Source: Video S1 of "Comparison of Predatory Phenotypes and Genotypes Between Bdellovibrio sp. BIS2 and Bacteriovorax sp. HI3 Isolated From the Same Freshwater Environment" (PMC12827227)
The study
The authors compare two predatory bacteria that attack Gram-negative prey, both isolated from one freshwater pond, using predation assays on agar and in liquid, microscopy and genome comparison.

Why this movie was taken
It is a representative recording from the swimming measurements. Each predator was grown with prey bacteria (E. coli HB101 was the prey used to prepare predator suspensions), for 20 h (BIS2) or 30 h (HI3), then passed through a 0.45 µm filter. The filtrate was viewed by dark-field microscopy with a 20x objective, so cells scatter light and appear bright on a dark background; there is no fluorescent marker. Left panel: Bacteriovorax sp. HI3. Right panel: Bdellovibrio sp. BIS2. The printed clock is in seconds and runs from 0.00 to 5.55 over 186 frames, about 0.03 s apart. The field of view is 188 × 141 µm, apparently for each panel. No scale bar is visible.

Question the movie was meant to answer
How do free cells of each strain swim, and how do their speeds compare?

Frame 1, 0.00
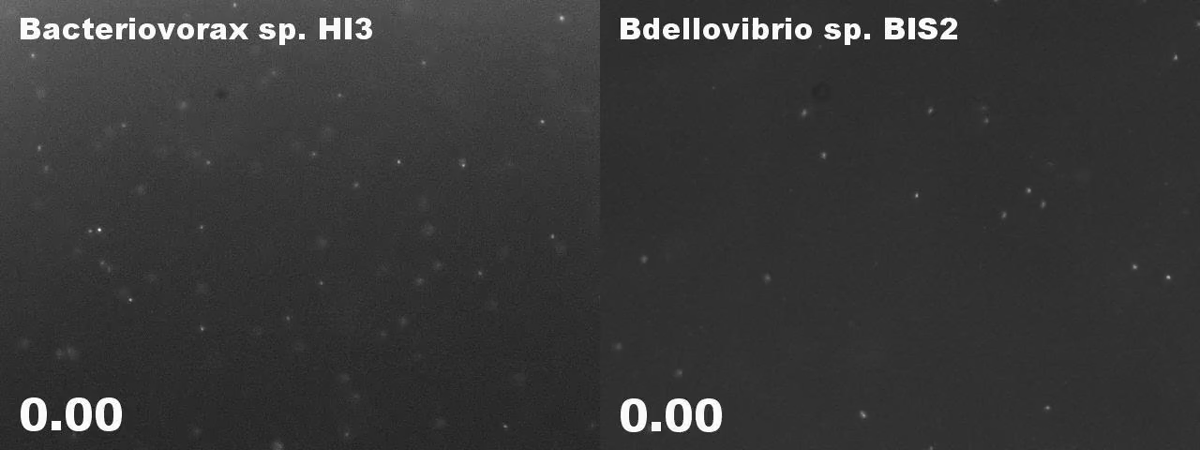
The free-swimming, prey-seeking cells of two predatory bacteria are filmed here, before they meet anything to eat. In well-studied *Bdellovibrio* and *Bacteriovorax*, such attack-phase cells are small curved rods that generally swim with one sheathed polar flagellum, whose rotary motor runs on the ion gradient across the inner membrane. They do not divide in this state; swimming spends stored energy on raising the chance of colliding with prey. After attachment, a typical predator enters the prey periplasm, digests the host, grows as a filament, then septates and releases new motile progeny.

Filtering at 0.45 µm should have removed most intact *E. coli* and occupied prey, so the points scattering light are probably mainly released predators, though small debris could look similar. The recording therefore probes swimming itself: speed, path shape and the share of cells that move.

At this moment both populations are dispersed as mostly separate cells. HI3 shows more of them, many as faint discs lying above or below the focal plane, whereas BIS2 is sparser; this reflects the suspensions' density, not swimming ability. One still cannot tell swimmers from drifting cells, and flagella and cell curvature are unresolved, so relative speed remains open.

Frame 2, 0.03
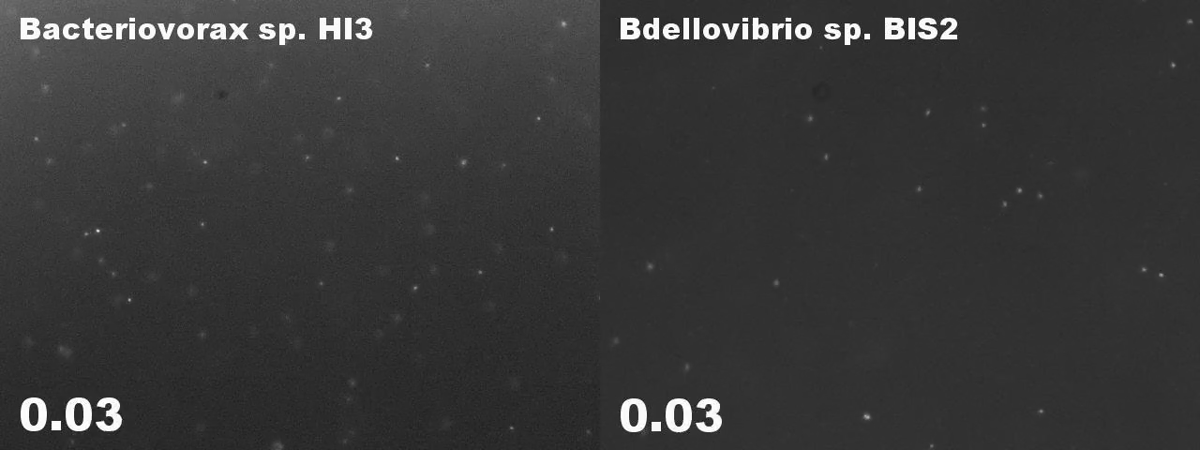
Many cells in both populations are swimming under their own power: within 0.03 s neighbours shift in different directions, which rules out shared flow as the main cause. Diffusion should move a cell this small by only a few tenths of a micrometre in that time.

Most BIS2 cells advance roughly 2–3 µm, including a group of three near mid-field that head different ways. HI3 is more mixed: some cells make similar steps, while several sharp, in-focus ones barely move, perhaps because they are stuck, paused, swimming along the viewing axis or not living predators. One HI3 cell blurs and dims as it leaves the focal plane, a reminder that the motion is three-dimensional.

The larger steps imply about 70–100 µm/s, within the fast range known for *Bdellovibrio*, probably driven by a rapidly turning polar flagellum. BIS2 seems to have the larger moving share, but one interval cannot rank speeds, and matching faint HI3 cells between frames is uncertain.

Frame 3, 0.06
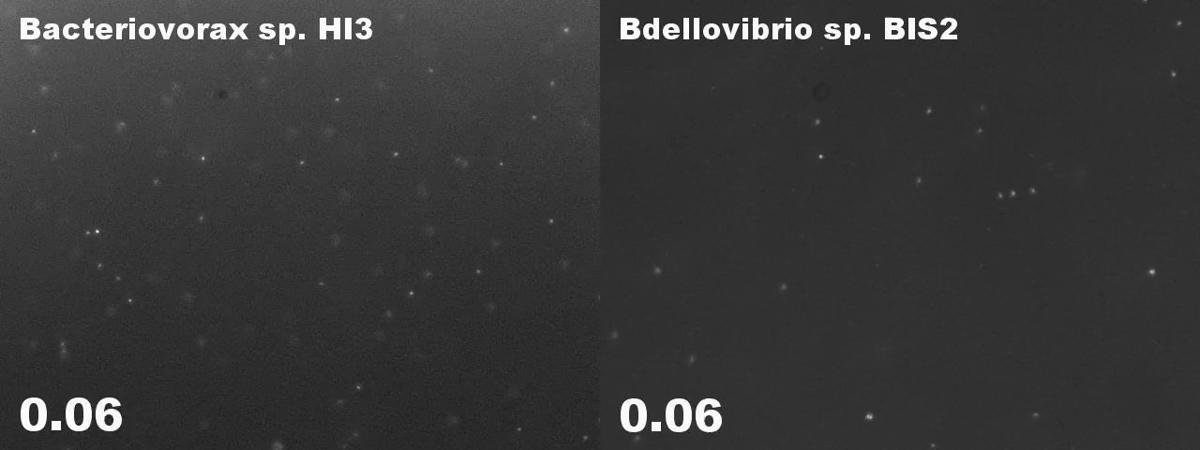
Both predators keep swimming, and BIS2 cells still appear slightly faster. Most BIS2 cells advance about 2–3.5 µm (roughly 60–110 µm/s). The mid-field trio falls into a loose row, each member having taken its own path, which again argues against shared flow. A few BIS2 cells barely shift, so not every cell is swimming fast.

HI3 movers travel about 1.5–2.7 µm, so the ranges overlap. The brightest HI3 cell, at mid-left, stays put while its fainter companion shifts slightly. Persistent stillness makes a stuck cell or debris more likely, though a stalled motor is possible.

Two BIS2 cells near the right edge have converged into one brighter point. They are probably crossing paths, perhaps at different depths, rather than attaching; their separation in a later frame would test this. Conversely, a blurred HI3 patch at lower left now resolves into two points, suggesting two nearby cells moving relative to the focal plane.

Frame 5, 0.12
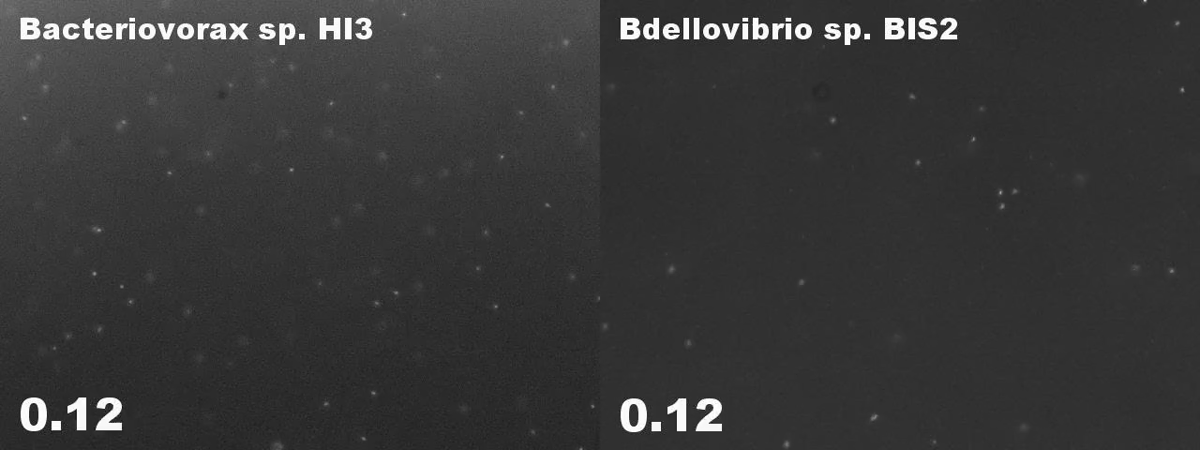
The BIS2 pair that had merged was only crossing paths: the two cells separate in opposite directions and end about 11–12 µm apart, so no attachment took place. Most BIS2 movers hold nearly straight courses at about 80–115 µm/s, as expected for runs driven by continuous flagellar rotation. One of the mid-field trio seems to turn back sharply while its two neighbours carry on. Motor reversal or a reorientation could explain this, but one brief switch among close cells is weak evidence.

The clearest HI3 swimmers also run fairly straight, at roughly 60–90 µm/s, so BIS2's lead is modest and the ranges overlap. HI3's lower-left pair drifts further apart, supporting two independent cells.

The brightest HI3 cell still stays put, but it dims as its companion closes in. It has probably shifted in depth or orientation, which weakens the idea that it is firmly stuck. Their apparent contact could again be overlap.

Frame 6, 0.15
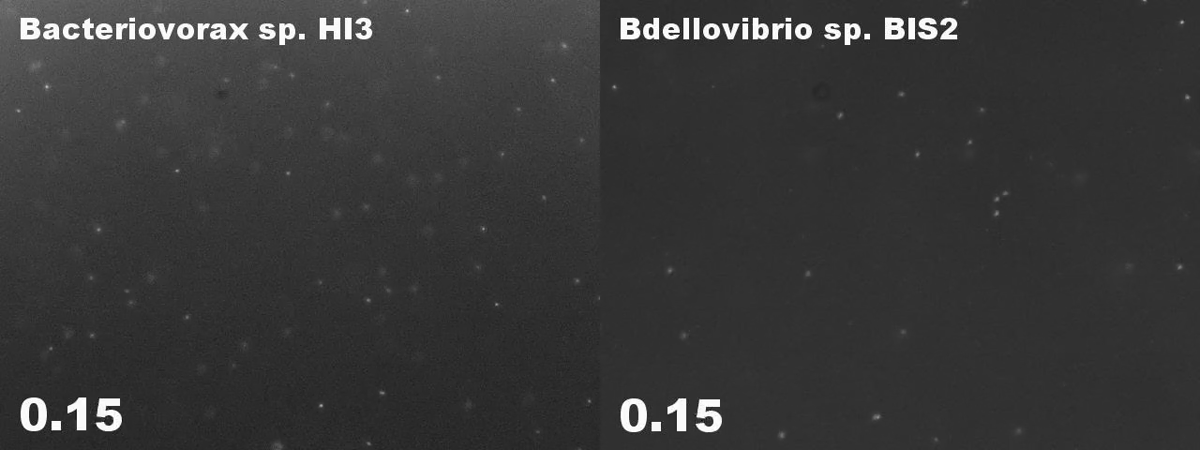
Both predators keep up fast, self-powered swimming, and one BIS2 cell has very probably reversed. The trio can be followed cell by cell: two members keep curving down and to the left, while the third, which had been heading up, now runs back down at nearly its former pace. Turning within about one frame without slowing for long suits a switch in motor rotation or an abrupt reorientation of the body better than a gradual curve.

Most BIS2 movers advance about 2.2–3.2 µm (roughly 75–105 µm/s), whereas clear HI3 movers cover about 1.5–2.8 µm (50–90 µm/s). BIS2's lead therefore persists, although the fastest HI3 cells match many BIS2 cells, so part of the difference may lie in HI3's slower members or in paths tilted out of the plane.

Depth changes show that such tilting occurs: among the HI3 cells at lower left, one sharpens after moving about 2 µm while another fades to a diffuse disc. A BIS2 cell below mid-field also comes into focus, so planar steps underestimate true speed in both strains.

The persistently still HI3 cell holds its place, so a non-motile cell or particle remains likely. Its companion is no longer separate, by overlap or loss of focus; attachment is not shown.

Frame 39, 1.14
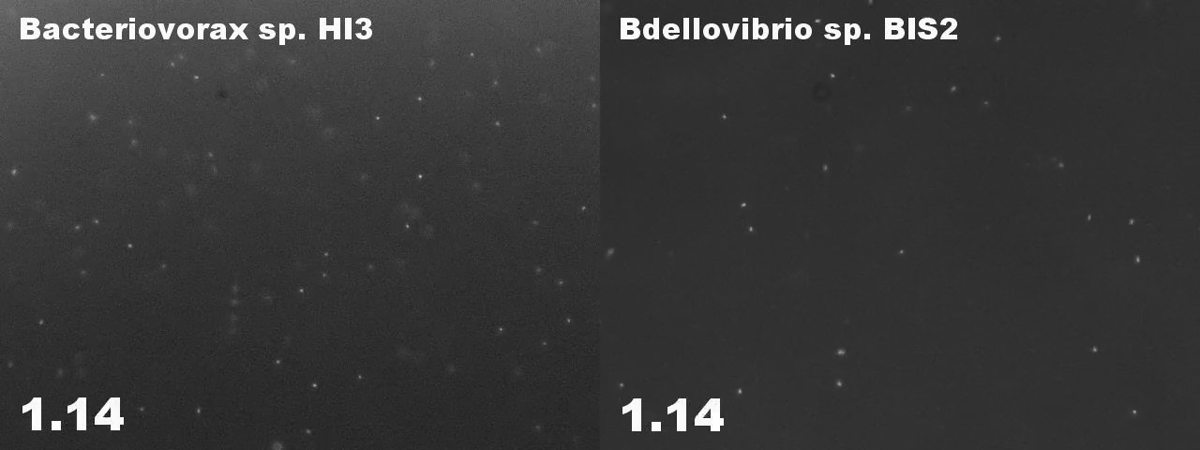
Both populations are still swimming fast about a second later, and cells of both strains now turn back on their own tracks. In BIS2, well-separated cells run forward for several frames, then return almost along the same line, each in its own direction, so flow cannot explain it. HI3 cells do the same from about 0.6 s onward, some staying sharply in focus throughout. A switch in polar-motor rotation is probable, as in other polarly flagellated bacteria (PMC4640873), though the flagellum is not resolved.

BIS2 also curves with a common handedness: of 14 runners followed for at least 0.3 s, 10 bend counterclockwise as viewed, none clearly clockwise, and 4 run nearly straight. HI3 runners bend both ways about equally. 

BIS2 runners make about 75–105 µm/s, although one elongated unit creeps at around 35 and another cell hardly moves. HI3 is more spread, with a typical mover near 63 µm/s against 90 for BIS2 and the fastest at about 100–110. Speed separates the strains better than the share of still cells, which is small in both.

One HI3 swimmer passes across a still neighbour and continues at full speed on a slightly bent path, without attaching. Four blurred HI3 cells line up after converging separately, so the row is not a septating filament.

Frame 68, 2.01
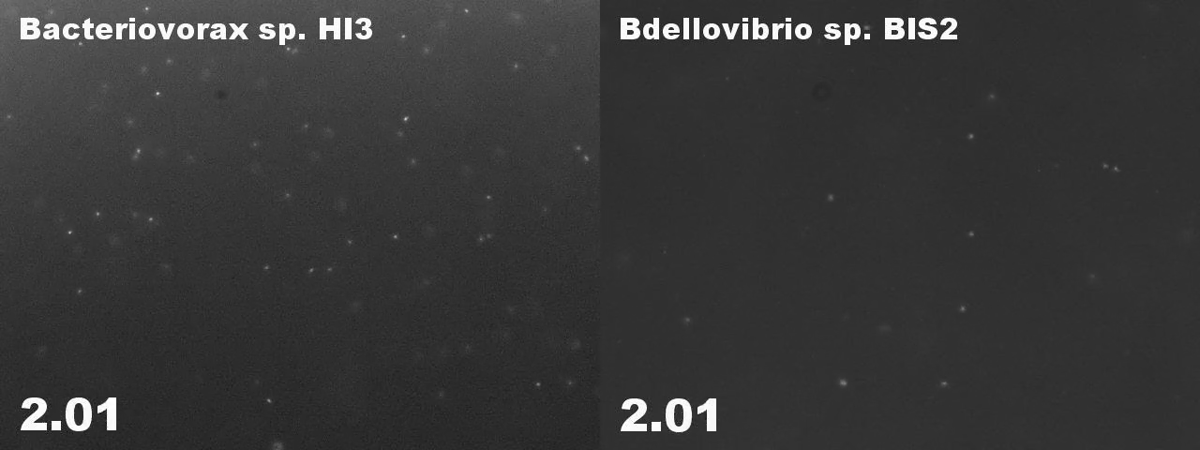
Both predators are still cruising, with no sign that either population is tiring after two seconds. They also change pace and direction: one BIS2 cell near the lower middle comes into focus heading downward, hardly moves for a frame, then sets off nearly rightward at roughly 80–110 µm/s, as a motor pause, reversal or turn from the viewing axis could produce. Another BIS2 cell bends smoothly, at about 75–95 µm/s, and an HI3 cell reverses cleanly in focus at about 1.6 s, going back along its track with little loss of speed. The steadier BIS2 runners make about 80–110 µm/s; clear HI3 runners at mid-left make about 75–85, while a neighbour curves and dims at nearer 50.

BIS2 also has slow members here: one stays put, the elongated unit creeps on at about 20–30 µm/s, and one moving at about 50 closes to about 3 µm from an almost still neighbour, so far without contact.

The row of four HI3 cells has dispersed, confirming chance alignment. Fewer BIS2 cells are visible, probably because swimmers left the thin focal layer. Two HI3 cells now nearly coincide; overlap is likelier than attachment.

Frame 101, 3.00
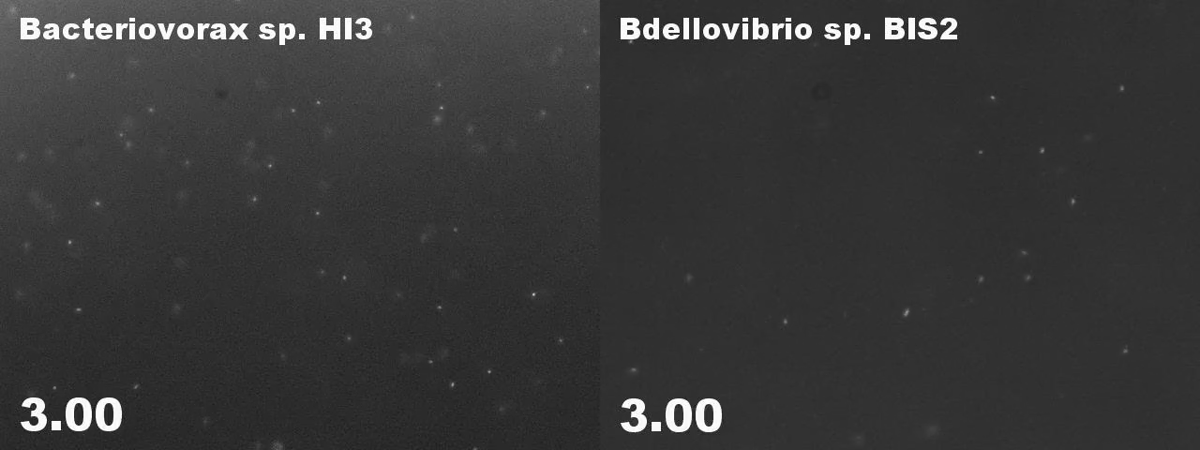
Both predators are still swimming vigorously after three seconds, and a close BIS2 encounter earlier in this interval ended with both cells leaving. The runner that was closing on a nearly still neighbour overlapped it at about 2.04 s; a frame later two cells were visible again, one departing downward at about 90 µm/s and the other back along the approach line at about 50. Which cell took which path is uncertain, but they did not stay attached, so contact or a very near pass probably changed at least one cell's course.

Some BIS2 cells steer round smooth arcs at about 65–105 µm/s. One at lower right bends counterclockwise, like most BIS2 runners. One at far left swings through more than 90° clockwise, after having turned back at about 2.45 s. Near a glass wall, reversing the motor flips the turning sense of polarly flagellated swimmers (PMC7834020), so this cell may be swimming backward, flagellum first.

Two BIS2 cells pass in opposite directions at about 70 and 95 µm/s just after one of them reverses. The cell that stayed put at 2.01 remains there. The bright elongated point near the lower middle, at about 40 µm/s, is the same slow unit as before, followed continuously; it has itself circled counterclockwise.

HI3 runners make about 55–85 µm/s at mid-left, one fading as it leaves focus, another sharpening as it enters. BIS2 keeps a lead of roughly 15–25 µm/s in the typical mover.

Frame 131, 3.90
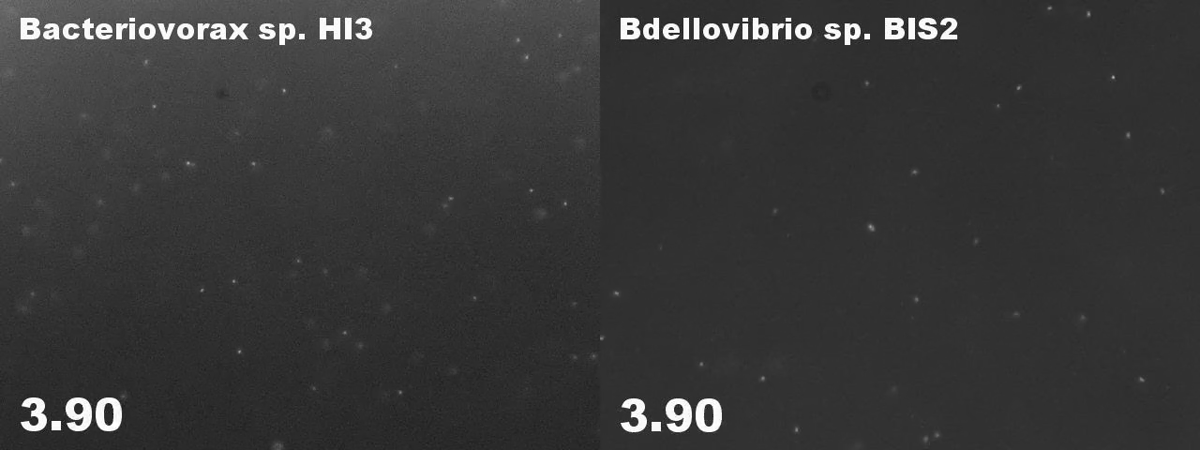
BIS2 keeps swimming fast, and its curving paths strengthen the case for steering near a surface. Five runners with different headings, at about 80–110 µm/s, all bend counterclockwise as viewed, some only slightly and one swinging from downward to nearly rightward; two others bend clockwise. In other flagellated bacteria, body and flagellum counter-rotate, and drag at a nearby wall turns cells with a common handedness; that is probable here, although the glass and flagella are unseen. The far-left cell that had been arcing clockwise turned back once more at about 3.03 s and then bent counterclockwise. A change of turning sense with a reversal is what a motor switch near a wall would give, though this is one cell.

One BIS2 cell arcs within about 2 µm of a nearly still cell and leaves at about 100 µm/s without attaching.

The elongated BIS2 unit can be followed without a break from 3.00. It remains a single unit at about 35 µm/s, which favours joined cells or a loaded or larger cell over chance overlap.

HI3 runners make about 70–100 µm/s at mid-left. Some bend clockwise, one fading as it leaves focus, others bend counterclockwise or run nearly straight, so no shared turning sense is evident. Typical movers over this interval made about 93 µm/s in BIS2 and 66 in HI3, a clear lead despite overlapping ranges.

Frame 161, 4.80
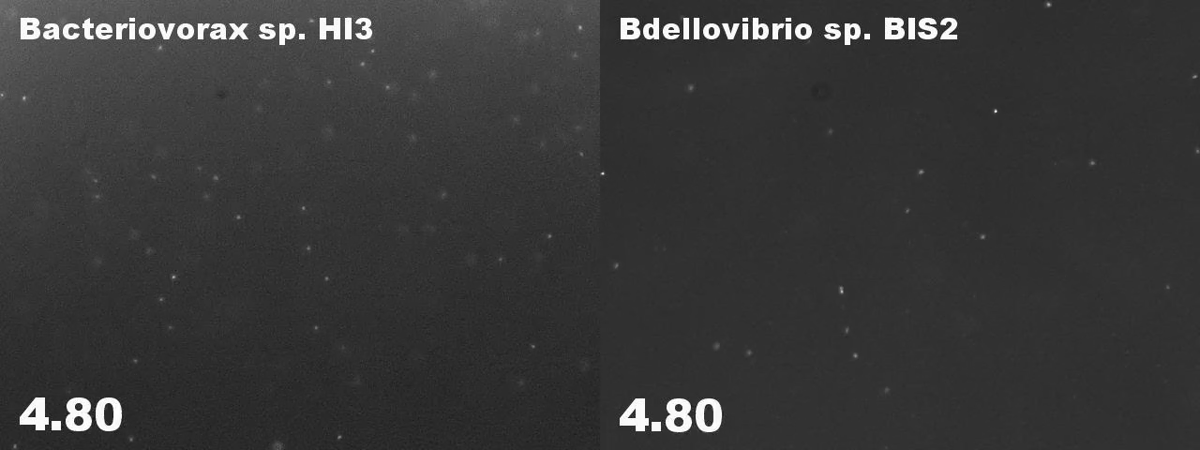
Both predators keep swimming fast near five seconds, and BIS2 again favours one turning sense. About ten BIS2 runners with different headings, at roughly 75–110 µm/s, bend counterclockwise and none clearly clockwise, although at least two others run nearly straight. That strengthens the case for drag at a nearby surface acting on counter-rotating body and flagellum. Two of the arcing BIS2 cells pass in opposite directions, about 9 µm apart, and continue. A closer pair, at first about 2.5 µm apart, also separates.

The elongated BIS2 unit, still the same one, makes about 40–45 µm/s and has turned back downward on its wide counterclockwise loop, so a joined or loaded but self-propelled cell remains likely. A runner is now approaching it almost head-on. Another BIS2 cell stays fixed but brightens, perhaps by tilting or shifting in depth.

HI3 at mid-left ranges from about 35 to 105 µm/s, its fastest cell matching BIS2. Three HI3 paths cross there without lasting contact. Counterclockwise HI3 bends are somewhat commoner at this moment, but many cells turn the other way and the balance over the recording so far is about even, so the contrast with BIS2's one-sided turning stands. It could reflect a different distance from the glass, since many HI3 cells lie out of focus, as well as a difference between the strains.

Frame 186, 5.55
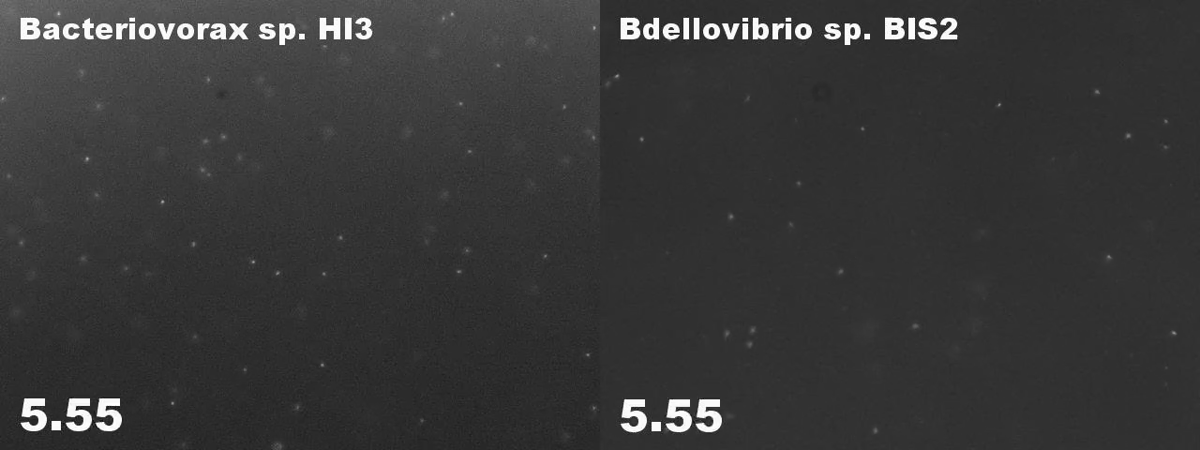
Both predators are still cruising at the end of the recording, and the slow elongated BIS2 unit has met a runner. At about 4.9 s the two came together almost head-on and overlapped for two frames; a compact cell then left upward at about 85 µm/s, consistent with the runner passing on, while the unit almost stopped (about 5 µm/s), looked compact and faded out of focus by about 5.3 s. No lasting attachment is visible. The unit probably tipped toward the viewing axis, whether or not contact caused it.

Reversals continue in both strains. One HI3 cell moves left at about 70 µm/s, almost stops for one frame, then returns near its own track at similar speed; a BIS2 cell near mid-field retraces its path at about 75 µm/s. Motor switching is probable, though flagella remain unresolved.

Several BIS2 runners at about 65–110 µm/s bend counterclockwise, but one at about 90 µm/s bends clockwise, so the shared handedness is a strong bias rather than a rule; distance from the glass or backward swimming could explain exceptions. A close BIS2 pair separates without attachment.

The fixed BIS2 cell has dimmed again and shifted only about 2 µm since 4.80. The still HI3 cell at mid-left is also there, about 11 µm from where it began and jittering as a free non-motile particle would, so it was not stuck.

Typical movers in this interval made about 87 µm/s in BIS2 and 65 in HI3, a consistent BIS2 lead with overlapping extremes.

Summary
The movie shows free-living cells of two predatory bacteria searching without prey. In related strains, attack-phase cells swim with a rotary polar flagellum, spending stored energy to raise their chance of meeting prey; here neither flagella nor curved cell shape is resolved. By 0.03 s neighbouring cells had moved in different directions by far more than diffusion allows, so both strains were self-propelled. Fast swimming continued to 5.55 s with no population-wide slowdown. BIS2 cells mostly ran fast along gentle counterclockwise arcs. HI3 cells were more mixed in speed and bent either way. Cells of both strains repeatedly turned back on their own tracks, from 0.12 s in BIS2 and about 0.6 s in HI3. Each strain also had a few still cells; one HI3 cell at mid-left jittered like a free non-motile particle for the whole recording. Cells passed in and out of focus, so swimming was three-dimensional. Close encounters that could be followed ended in separation, as at 0.12 s and 2.04 s in BIS2, and no lasting attachment, growth or division was seen.

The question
In this recording BIS2 swims faster. Among cells followed for at least 0.2 s and moving above 30 µm/s, the typical (median) BIS2 cell made about 90 µm/s and the typical HI3 cell about 67. BIS2 led in every interval, by roughly 15–27 µm/s. BIS2 speeds cluster near 85–105 µm/s with a slow tail. HI3 speeds spread from about 35 to 97, so the fastest cells overlap, but only about one HI3 track in nine exceeded the BIS2 median. Swimming consists of straight or curved runs with reversals in both strains; a lower estimate is one per 3–5 s of swimming per cell. The nearly still share was similar, or slightly larger in HI3. Limits remain: this is one recording per strain, cells are counted again when their tracks break, and tilted paths lower apparent speed, perhaps more in HI3, where many cells are out of focus. The few longest tracks do not separate the strains. Culture times also differed (20 h and 30 h), so replicate cultures and three-dimensional tracking are needed.

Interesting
BIS2 has a strong turning bias. Of 71 runners followed for at least 0.3 s, 53 bent counterclockwise, 4 clockwise and 14 ran nearly straight; in HI3 the numbers were 55, 58 and 79. Drag from a nearby surface on a counter-rotating body and flagellum could cause this, as such drag makes *E. coli* circle near a wall (PMC4438609). Confidence is high for the bias here and low for a strain difference in mechanism, because HI3 may have been filmed farther from the glass; tracking curvature at known distances from each wall would test it.

Reversals are common in both strains. One BIS2 cell arced clockwise after turning back at about 2.45 s, then counterclockwise after turning back again at 3.03 s. In *Helicobacter pylori* the turning sense near a surface flips with motor direction (PMC7834020), so motor switching is probable. Confidence is high for the reversals and moderate for the cause; faster imaging with labelled flagella, or tethered cells, would test it.

An elongated BIS2 unit, followed from 0.00 to about 4.9 s, swam at only about 20–45 µm/s and turned counterclockwise through nearly two full circles. It nearly stopped after meeting a runner at 4.9 s. It may be two joined cells, a larger cell, or one carrying debris. Confidence is high that it is one unit and low for its nature; high-magnification imaging with membrane and DNA stains could distinguish these.

